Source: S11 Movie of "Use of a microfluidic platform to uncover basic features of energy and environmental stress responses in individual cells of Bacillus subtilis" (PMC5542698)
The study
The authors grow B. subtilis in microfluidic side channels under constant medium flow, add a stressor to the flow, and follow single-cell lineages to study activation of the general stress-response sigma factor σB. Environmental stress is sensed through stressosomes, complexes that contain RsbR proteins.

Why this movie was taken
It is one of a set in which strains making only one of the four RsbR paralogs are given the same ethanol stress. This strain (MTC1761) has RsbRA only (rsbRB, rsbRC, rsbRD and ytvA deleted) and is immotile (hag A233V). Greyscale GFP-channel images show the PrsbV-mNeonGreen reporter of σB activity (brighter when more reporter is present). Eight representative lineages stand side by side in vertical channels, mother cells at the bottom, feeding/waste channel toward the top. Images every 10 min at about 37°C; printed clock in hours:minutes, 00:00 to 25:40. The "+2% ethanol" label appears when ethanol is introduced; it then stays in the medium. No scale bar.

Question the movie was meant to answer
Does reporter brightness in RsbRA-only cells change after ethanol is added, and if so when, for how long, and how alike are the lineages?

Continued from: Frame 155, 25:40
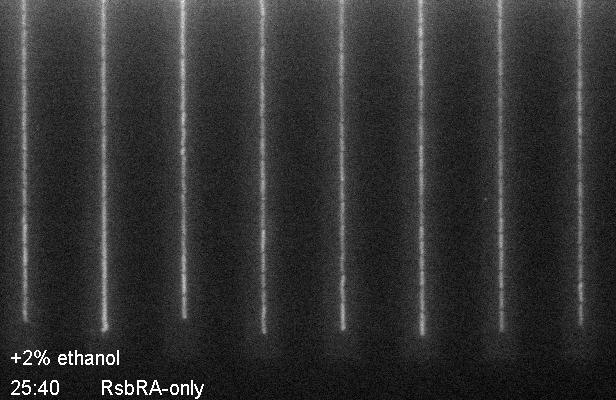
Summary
In *B. subtilis*, stressosomes containing RsbR proteins hold RsbT. Stress frees RsbT to activate RsbU, RsbV then captures RsbW, and σB is released. PrsbV-mNeonGreen reports the last step, with a maturation delay and dilution by growth; the upstream steps are known from other work.

In these RsbRA-only cells, σB output was basal before ethanol, apart from brief bursts in single lineages (sixth and seventh at 03:40, fifth at 07:00). Ethanol was labelled from 09:00, and nothing shared changed by 09:40. All eight lineages brightened at 09:50 and rose further at 10:00, reporter peaked around 10:10–10:20, dipped slightly in every lineage at 10:30 and fell clearly at 10:40, partly through softer focus. A slow decline continued past 12:00, then reporter levelled off near one and a half times its pre-stress value at comparable focus. Until 25:40 each lineage followed its own course, with scattered bursts and no second shared rise. Doubling lengthened from about 23 to 30 minutes before ethanol and to about 35 during it. Cells lost near closed ends were replaced by relatives, before as well as after ethanol.

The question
The movie largely answers it. Yes, reporter brightness rises after ethanol: absent at 09:40, shared at 09:50, and highest about 70–80 minutes after the label. It stays above half its peak rise for roughly an hour. The lineages agree on one early rise but differ in speed and height: the second and sixth lag at 10:00, and the third and eighth mother ends stay dim. Later they are uncoordinated. Display saturation at the peak and focus changes limit exact amplitudes.

In companion movies, wild-type cells peak at the same time and are back to their level just before the response by about 11:30, whereas RsbRC-only cells climb until about 11:30 and then stay high. RsbRA alone therefore gives the transient, wild-type-like response, as also found in later work [PMC9765535]. Cells lacking RsbU show no early peak but a gradual, lasting rise of 40–50%. The early peak thus probably needs RsbU; the late elevation may not.

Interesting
1. Single cells burst without ethanol (03:40, 07:00) and again long after it arrives (14:50, 16:30). Cells lacking RsbU also burst before ethanol, though less strongly than the sixth lineage at 03:40, so RsbT–RsbU signalling is not required for all of them. I am sure the bursts are real, but not of their cause; noise in the core circuit or the RsbP branch is possible. A constitutive second reporter, and a strain lacking both RsbU and RsbP, would separate these from expression noise.

2. Related cells share reporter level: the seventh lineage's dim stretch lengthens yet stays dim between bright neighbours (10:10–10:30). Responsiveness may be inherited for a generation or more. I am moderately sure; lineage tracking with promoter activity corrected for dilution would separate inherited state from inherited protein.

3. Individual cells lose signal within 10–20 minutes (first lineage 09:10–09:30, seventh by 12:20), and some dark segments ride outward without lengthening. Lysis is likely, but displacement could explain some cases. Closed-end cells also vanished before ethanol (seventh 03:50, sixth 07:20), so ethanol is not needed. Phase contrast with propidium iodide, with and without ethanol and in a *sigB* mutant, would test whether it adds to the loss.

